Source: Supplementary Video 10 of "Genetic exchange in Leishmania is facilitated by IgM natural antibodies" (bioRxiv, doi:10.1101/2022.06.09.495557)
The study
The authors ask whether components of host blood, including IgM antibody, affect how Leishmania parasites behave and exchange genetic material, in culture and inside the sand fly gut. Flies (Lutzomyia longipalpis) are infected with L. major by feeding on mouse footpad lesions, and some are given a second, uninfected blood meal six days later. That blood is washed rabbit red cells in fetal bovine serum, with or without added bovine IgM.

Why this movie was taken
It shows the contents of a midgut dissected 24 hours after a second uninfected blood meal containing IgM (500 µg/mL); it is labelled event 1 at this time point. Single panel, transmitted light, no fluorescent marker described, so colours are not reporters. The caption says partially digested red blood cells are visible. The exact parasite line, microscope set-up and frame interval are not stated for this movie. No clock is printed. Scale bar 50 µm.

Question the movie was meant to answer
How are the parasites arranged in the midgut contents one day after this blood meal, and how do they move?

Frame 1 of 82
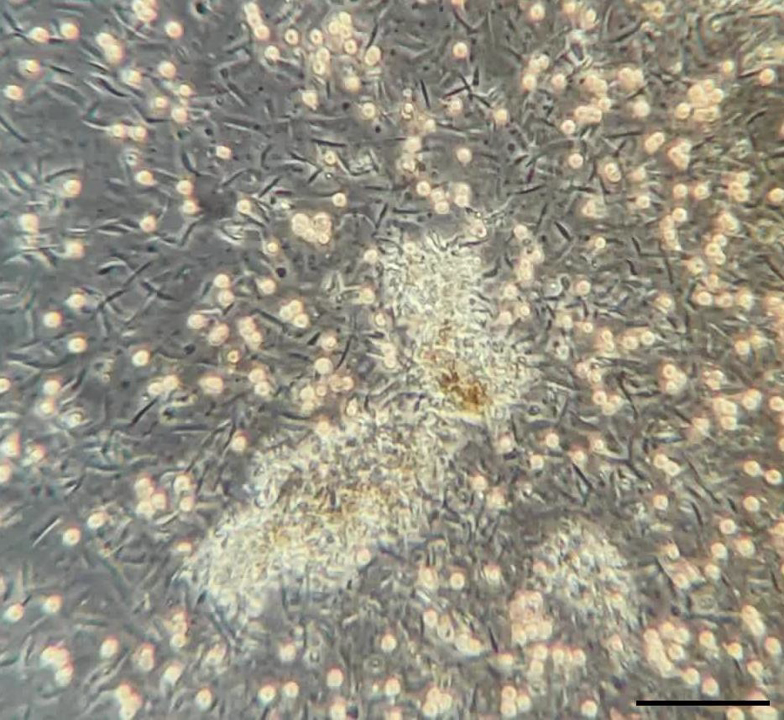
Leishmania promastigotes live in the sand fly gut as slender cells, each pulled along by a beating flagellum at its front end. Six days after infection these flies took a second, uninfected blood meal, and 24 hours later the dissected midgut contents hold two populations. The rabbit red cells are still numerous, rounded and refractile, singly or in small groups, so digestion is incomplete. Among them lie very many thin, dark parasites, mostly separate and pointing in all directions.

The parasites are not evenly spread. Two large dense masses, roughly 75 and 120 µm long and almost touching, and a smaller, looser one nearby have a fine, grainy texture, with slender bodies at their margins. They are probably packed promastigotes, with few recognisable red cells inside; brown material within the larger two is probably haem-rich digestion residue. Gut debris or remnants of the peritrophic matrix, which encloses a blood meal, could also contribute.

IgM has many binding sites and can cross-link cells, so the added antibody might hold parasites together; close contact could in turn favour genetic exchange. One fly sample cannot prove that cause. A still frame also cannot show motility: beating within the masses would identify living parasites, whereas inert debris would only drift.

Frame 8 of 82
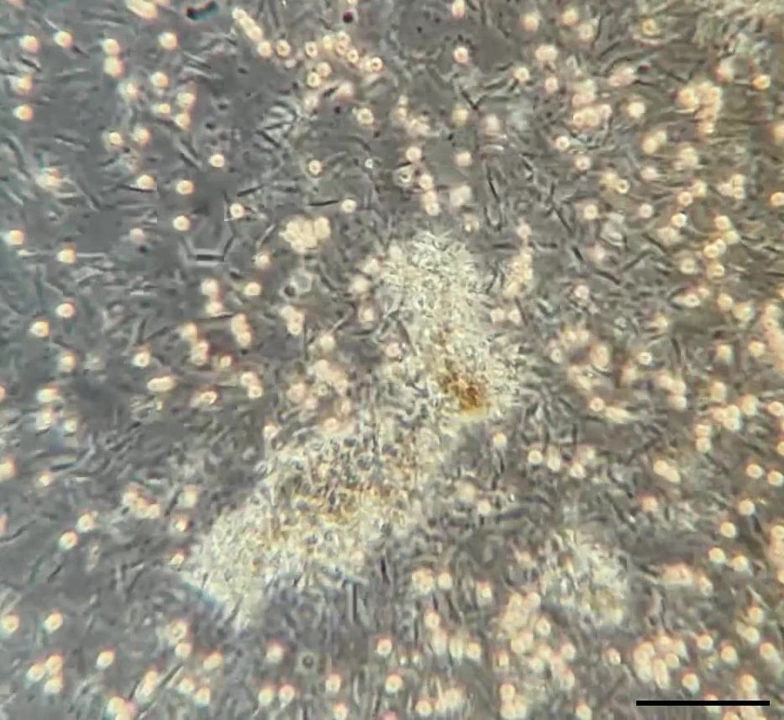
The free promastigotes are swimming, which the first frame could not show. Between successive frames the slender cells around the masses change position and angle so thoroughly that individuals cannot be followed, while neighbouring red cells keep nearly the same arrangement and shift only a few micrometres. About four in five of these red cells share one direction, from the upper mass toward the lower, so the fluid is creeping slowly as well. That creep alone would carry parasites and red cells together, so the parasites are probably driving themselves with their flagella; the beat itself is not resolved, and without a frame interval no speed can be given.

The two large masses stay in place within this drift, with much the same outline and the brown deposit still lodged in the upper one. Whatever they contain is therefore held together against the jostling of swimmers, as expected if parasites adhere to one another or to a shared matrix, whether through IgM, parasite secretions or gut residue. Their grainy interior and fringed margins change in fine detail, consistent with tethered cells wriggling, but focus also shifts, so living motion inside remains probable rather than shown. No parasite can be seen clearly joining or leaving.

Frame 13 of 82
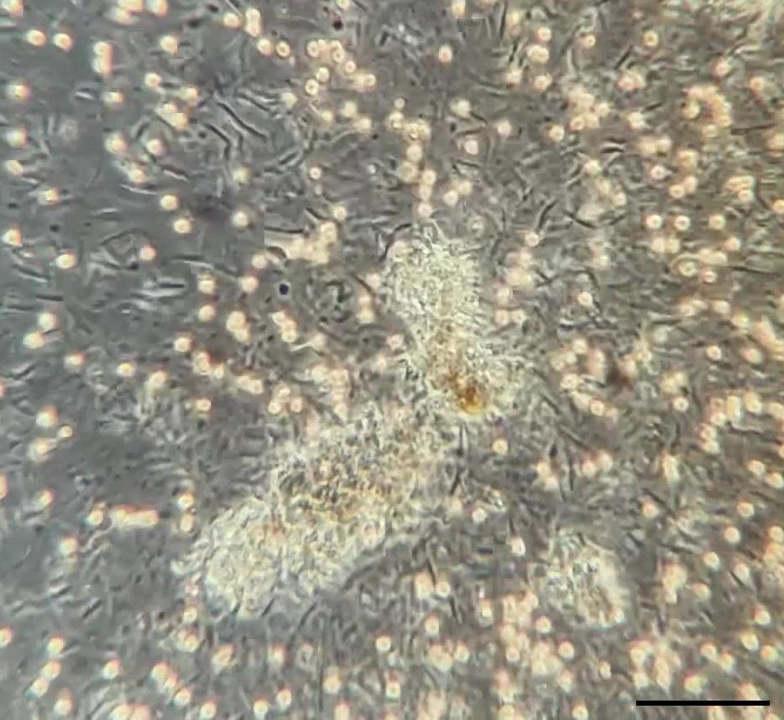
The swimmers keep stirring the midgut contents while the fluid creeps on, and the red cells act as passive tracers of both. About three quarters of them still shift in the shared direction, but typically by only 1 to 2 µm. On top of this, to one side of the upper mass, one red cell moves about 5 µm toward a neighbour that hardly shifts, while slender parasites around them change position and angle from frame to frame. That uneven part of the motion fits local pushing, or small eddies driven by many flagella.

The two large masses neither disperse nor merge, and the brown deposit stays put. The upper mass looks slightly narrower above that deposit and the smaller mass crisper, but focus could explain both, so this is not evidence of compaction. Short projections still fringe the margins, probably promastigotes attached at one end with the other free. Held cells and free swimmers thus persist side by side, and nothing yet shows exchange between them.

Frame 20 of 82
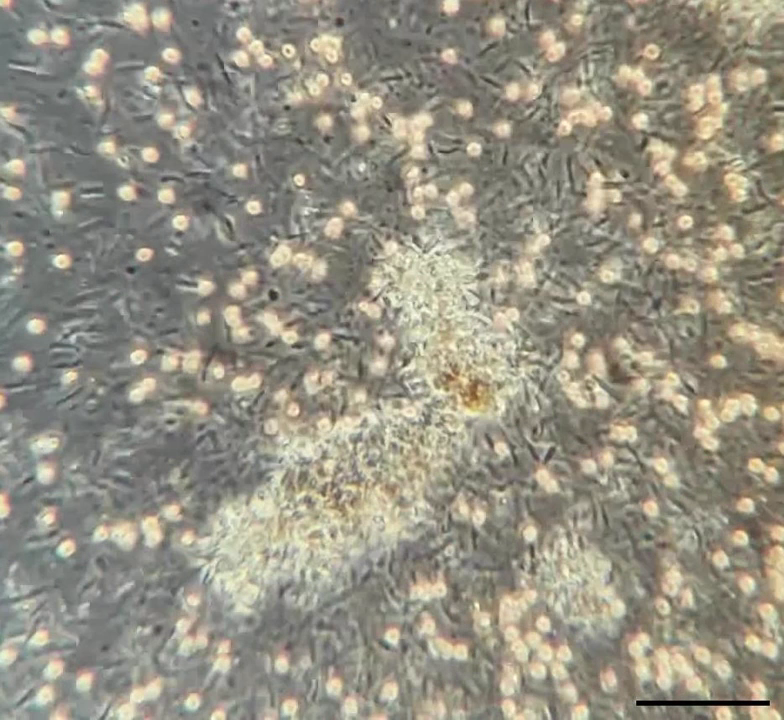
The swimmers keep pushing the midgut contents about, and over this interval the shared drift nearly pauses in most of the field, so their local effect stands out. The typical net shift falls below about 1 µm, yet to one side of the upper mass two red cells about 30 µm apart each travel some 6 µm in nearly opposite directions, while others nearby stay within a few micrometres of where they were. Small, short-lived flows or direct knocks from many beating flagella would probably produce this; a shared current would not.

The masses persist, and the brown deposit remains lodged in the upper one. The small mass has edged perhaps 3 µm further in the direction the red cells had been drifting. At the top of the upper mass and around the smaller one, slender bodies now stand out at the margin, many pointing outward. This supports the reading that the outer layer at least is made of promastigotes, probably attached at one end. Their arrangement varies between frames as living cells would, although focus changes too. Which end is anchored, and whether IgM does the anchoring, cannot be seen, and no clear growth or shedding occurs.

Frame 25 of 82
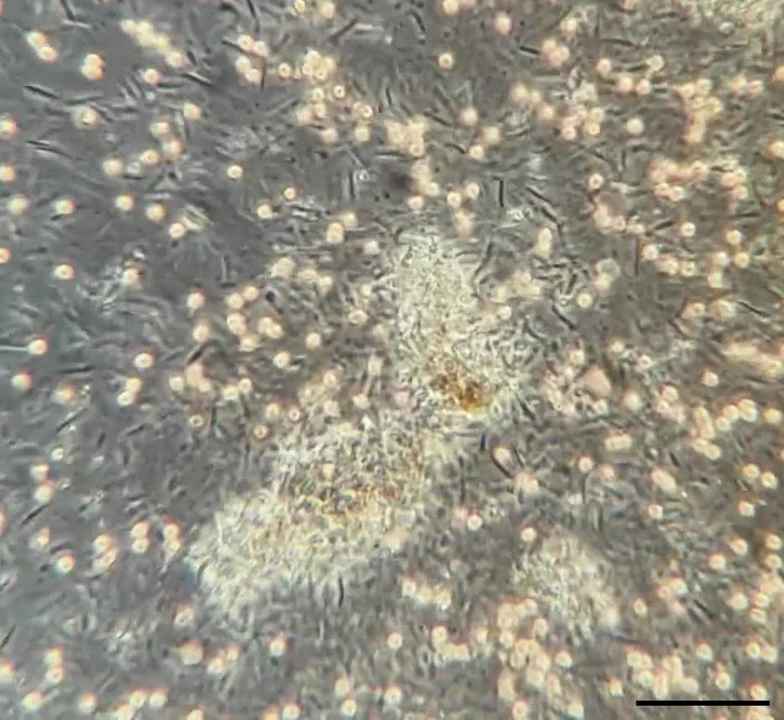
The shared drift resumes, carrying about nine in ten red cells the same way by a typical 2 µm, and the swimmers add local pushes to it. On the cell-sparse side beyond the upper mass, several red cells move roughly together by 3 to 8 µm while others barely shift. Here a loose tangle of slender parasites, drifting in place and changing shape between frames, ends up against a single red cell. That cell travels about 9 µm, roughly 4 µm of it as the tangle reaches it. Its path follows the drift but is much longer than average, so shoving by beating cells probably adds to the flow. The tangle could be a passing pile-up, or a small group starting to hold together; its persistence will decide.

The large masses stay where they are in this moving fluid, and the brown deposit stays put, so they are probably held to something or too large to be carried easily.

Both large masses remain coherent. The upper mass has lost brightness along one shoulder, but its edge varies from frame to frame as focus moves toward the free swimmers, so shedding cannot be inferred.

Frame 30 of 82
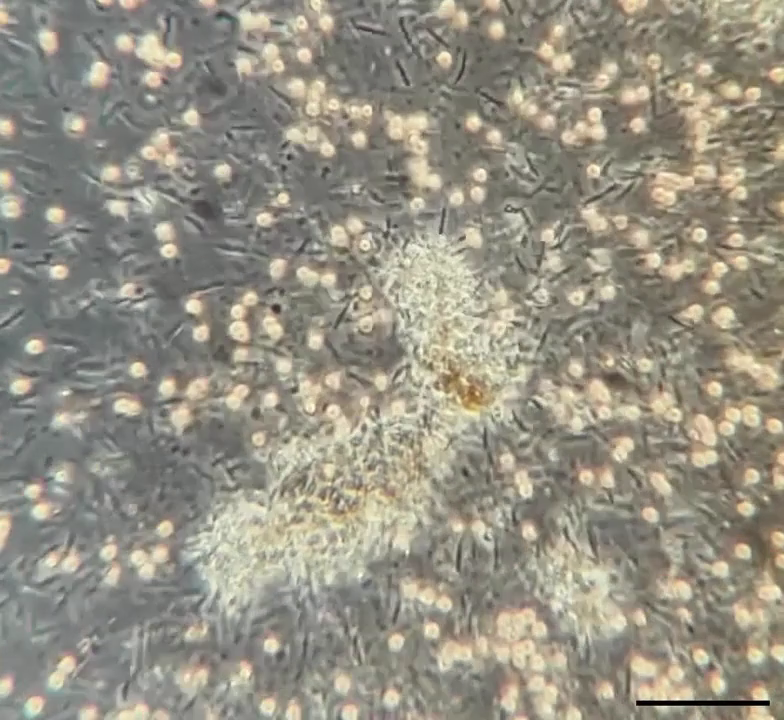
The loose tangle does not hold together: over these few frames its slender bodies spread around the red cell beside it, then thin out until that cell lies almost clear, about 5 µm further on. A passing pile-up of swimmers is therefore the better reading, although the parasites may also have left the focal plane. If IgM is making parasites sticky here, this contact was not enough to form a lasting clump.

Nearby, two red cells move 8 to 9 µm along converging paths and end up nearly touching, mostly late in the interval. Both travel broadly with the shared drift, which carries about four in five red cells by a typical 2 µm, so local pushing probably accounts for their extra speed and their convergence rather than for the whole movement.

The large masses resist both stirring and drift, and the brown deposit barely moves. The upper mass regains its bright shoulder, so the earlier dimming was focus rather than shedding. Around the lower and smaller masses, many slender bodies lie side by side and point outward, consistent with promastigotes attached at one end, but the attachment itself is not resolved.

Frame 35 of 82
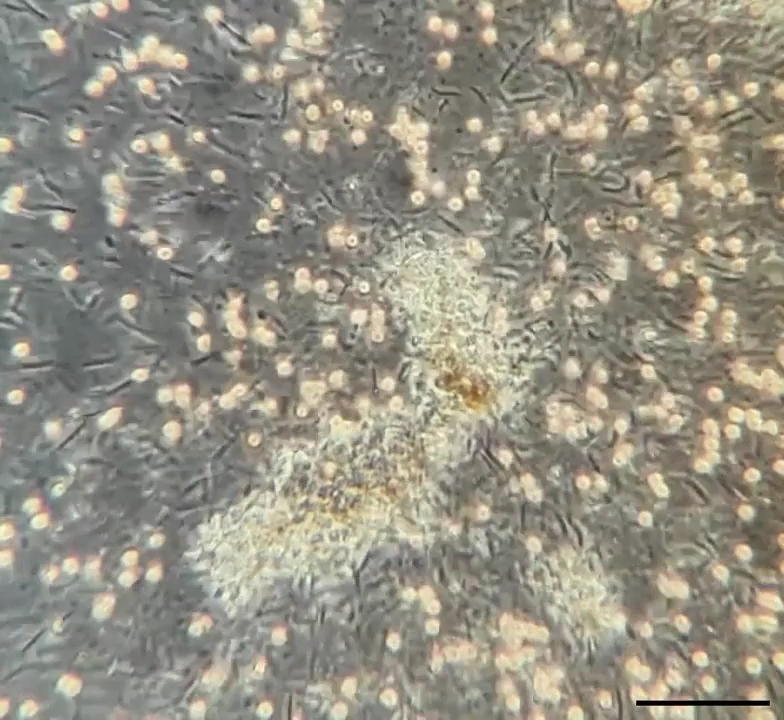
The swimmers keep stirring the fluid, and the red cells nearest them respond individually even while most still share a slow drift. On the cell-sparse side, two red cells about 30 µm apart travel roughly 4 and 5 µm in nearly opposite directions, one steadily and the other in jerks. Close by, one of a touching pair moves about 6 µm while its partner stays almost put. This fits many short-range pushes superimposed on the drift, which moves nearly four in five red cells one way by a typical 1 to 2 µm. The separation also suggests that these red cells are not firmly glued together, despite the added IgM. Several free parasites are bent or wavy, as expected of flexing, flagellated cells, though the beat itself is still unresolved.

The small mass goes with the drift, shifting about 3 µm without breaking up. The lower mass shows the contrast: a red cell apparently lodged within it, or lying just above or below, shifts less than 1 µm, and the brown deposit is equally still. The lower mass probably holds its contents in a cohesive mesh and is itself held. Its fringe looks shorter, but focus varies, so this is not detachment.

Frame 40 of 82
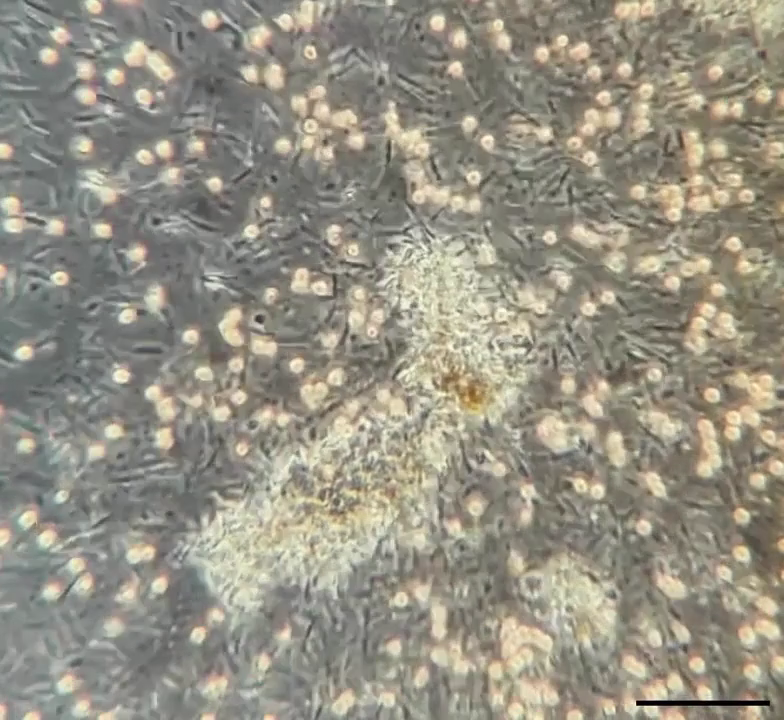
The swimmers keep separating red cells that the drift carries along. On the cell-sparse side, two neighbours about 9 µm apart end about 18 µm apart, with most of the separation in one step midway through. Both travel in the direction of the shared drift, but one goes roughly twice as far as the other, so a short-range push or small eddy probably added to the flow; either way, this argues against firm IgM bridges between these red cells.

Close by, a small bundle of slender parasites persists through the whole interval, shifting about 10 µm while opening into a ring, then a star, then flattening. Unlike the earlier pile-up, it has not yet dispersed, so these parasites may be loosely attached and still beating, although chance crossings with members being replaced remain possible.

The large masses stay coherent and in place. The small mass does not stay: it has now travelled about 12 µm from its starting point, the way the red cells around it are drifting, and keeps its form. It is therefore probably a free clump carried by the fluid. The long outward fringe of the large masses is visible again, which supports focus rather than detachment as the reason it looked shorter. The red cell I placed in the lower mass can no longer be picked out, so it is weak evidence for a cohesive mesh.

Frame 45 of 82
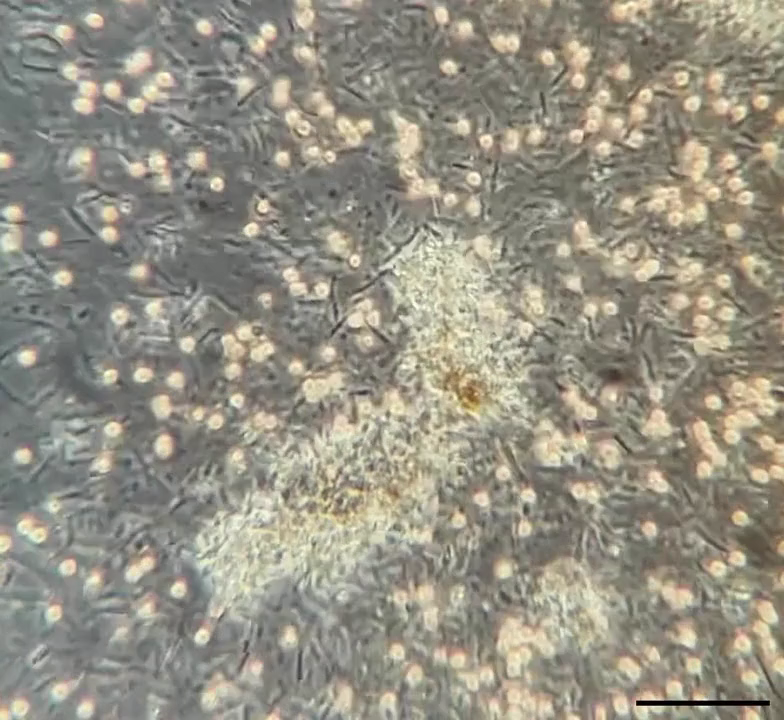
The free promastigotes keep forming tangles, but the bundle I followed no longer makes a convincing case for attachment. It stays compact at first, then loosens until it is hard to recognise midway through; an open, star-like tangle then appears roughly 10 to 15 µm away. This could be the same group reopening or newly crossing swimmers, and a second tangle beside it is equally variable.

Nearby, a red cell that becomes clear beside an upper neighbour about 11 µm away moves progressively toward it until the two overlap in view, while another red cell some 50 µm away shifts less than 3 µm. Curved outlines beside the pair may be bent parasites pushing it, although defocused halos could look similar. Overlap does not show adhesion.

The large masses keep their form and the brown deposit stays put, so their cohesion still outlasts anything forming among the swimmers. Another pale, grainy mass of similar texture is now recognisable at the field edge, on the side the red cells are drifting from; only its tip is in view, so it is probably being carried in. The small mass and fringes fade, consistent with another focus shift.

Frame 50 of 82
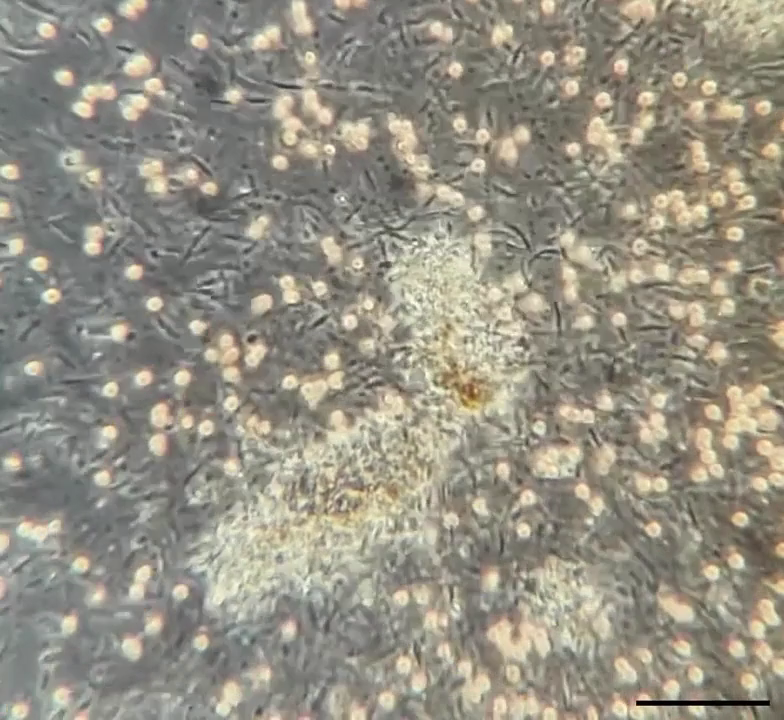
The swimmers still bring red cells together and push them apart, so an encounter alone does not create a bond. On the cell-sparse side, one red cell moves about 6 µm away from a neighbour that barely shifts, widening their gap from roughly 12 to 17 µm. Nearby, a pair first stays about 10 µm apart, then closes late until the two blur together; they could be touching or lying at different depths. Farther from the masses, two red cells travel 8 to 10 µm in much the same direction, so gentle regional drift continues beneath this local pushing.

The star-like tangle of parasites loses its form midway, and another tangle is visible close by at the end. Tangles that come and go this way are more likely crossing swimmers than lasting clumps, although focus may hide some members.

The large masses and their brown deposit hold firm. The small mass and outlying parasites look crisper again, supporting focus as the cause of their earlier fading.

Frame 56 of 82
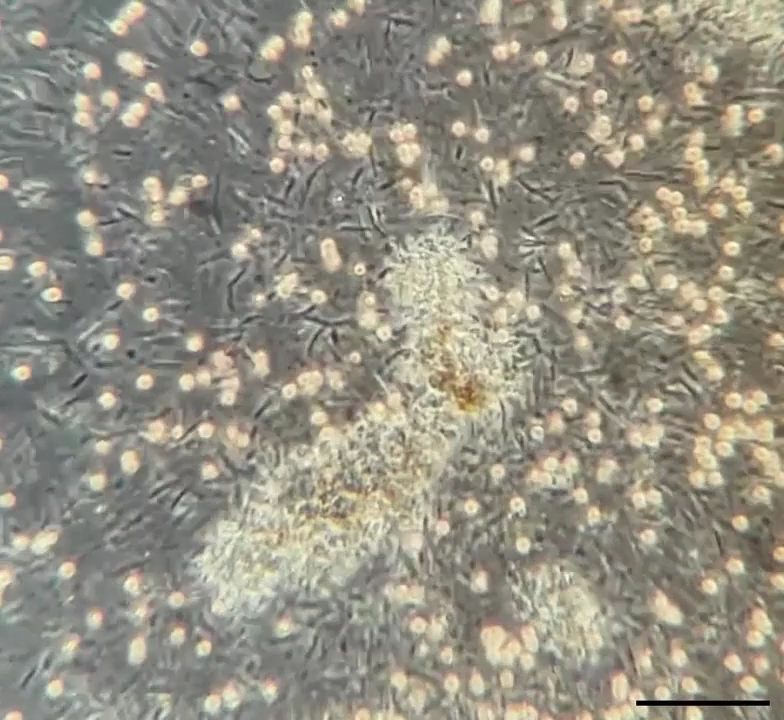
The swimmers and a gentle regional drift now carry red cells along together. On the cell-sparse side, several red cells shift about 4 to 8 µm toward the lower mass at different times, one making much of its move at the end, while a pair farther out hardly moves. Between them, a red cell leaves a small cluster and ends almost touching another, their centres closing from roughly 14 to 7 µm; the cluster itself rearranges, so its members are not rigidly bound.

A small group of parasites recurs in one place as parallel bars, chevrons, a star and a narrow bundle, then becomes indistinct. It may be a short-lived cluster, but members cannot be tracked, and blended video frames could repeat one moving cell.

The masses stay coherent, and the brown deposit moves no more than about 3 µm. Slender bodies stand out at the upper mass's tip and along the lower mass, supporting a promastigote-rich surface; the altered shoulder brightness is probably focus.

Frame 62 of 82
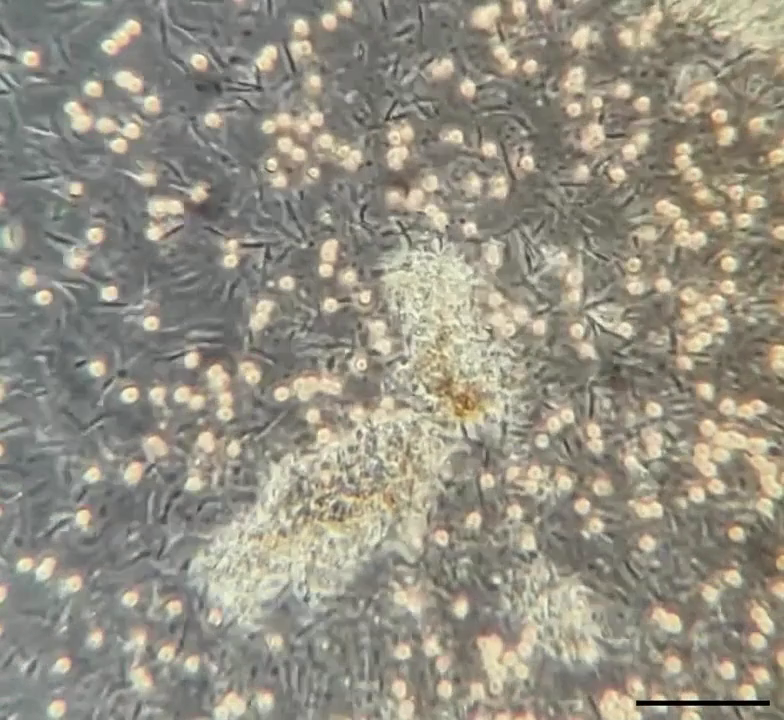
The shared drift strengthens, and nearly every red cell now moves the same way. Across the whole field the typical shift is about 4 µm, in the direction from the upper mass toward the lower one, so fluid flow rather than stirring dominates this interval. On the cell-sparse side one red cell drifts about 11 µm almost throughout, whereas another moves about 6 µm only at the end, so the flow still varies locally in strength and timing.

The swimmers rearrange the red cells within this flow, with a sign of small-scale rotation. Two red cells swing around each other by roughly 50 to 60°, mostly in the second half, while their centres stay about 11 to 13 µm apart. A small eddy made by beating flagella could do this; a parasite linking them is possible but not seen. Nearby, another pair holds steady, then separates from about 13 to 19 µm.

Beside the upper mass, slender parasites form a star-like array late on, probably another tangle, although crossing swimmers could look the same. The large masses stay coherent and in place, and the brown deposit shifts only about 2 µm. Neither stirring nor this stronger flow breaks them up or carries them off, so they are probably held, while the mass at the field edge keeps edging into view.

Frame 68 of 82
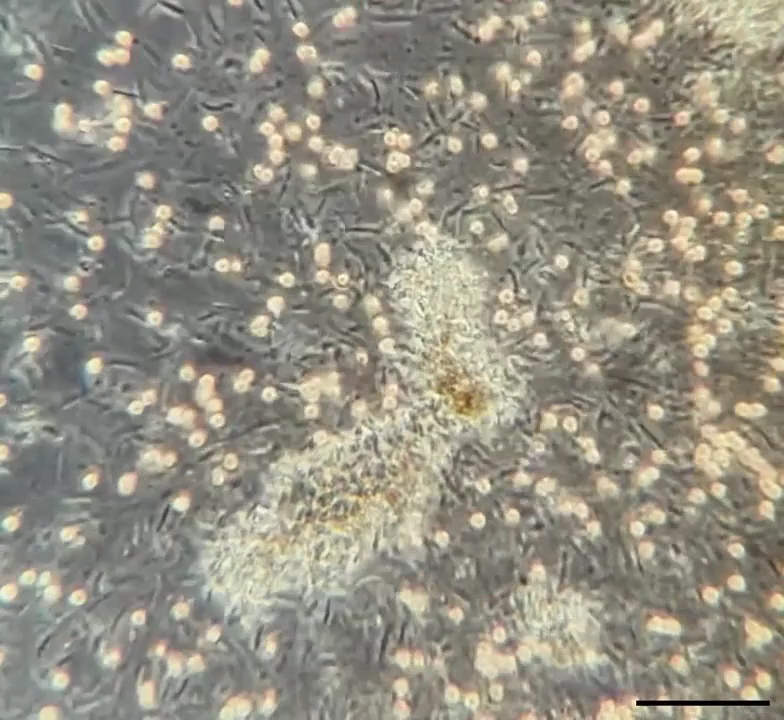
The swimmers still mix the midgut contents unevenly, and one touching pair of red cells now rides that motion without separating. On the cell-sparse side, this pair appears to stay in contact while turning by nearly a right angle, probably rotated by beating parasites; slender bodies crowd it partway through. Weak adhesion is possible, but staying together briefly does not show an IgM bond.

Close by, two red cells each move about 13 µm, mostly around the middle of the interval, while a third nearer the upper mass shifts only about 2 µm. The shared drift has weakened here to about 2 µm, so such large differences over a few tens of micrometres fit local pushes or eddies better than uniform flow.

Beside the upper mass, the star-like array has blurred into a hazy patch, so it gives no evidence of a stable clump, though focus may hide it. The large masses stay coherent and the brown deposit shifts about 2 µm. The small mass moves on by 3 to 4 µm with the fluid around it; its crisper look is probably a focus effect rather than compaction.

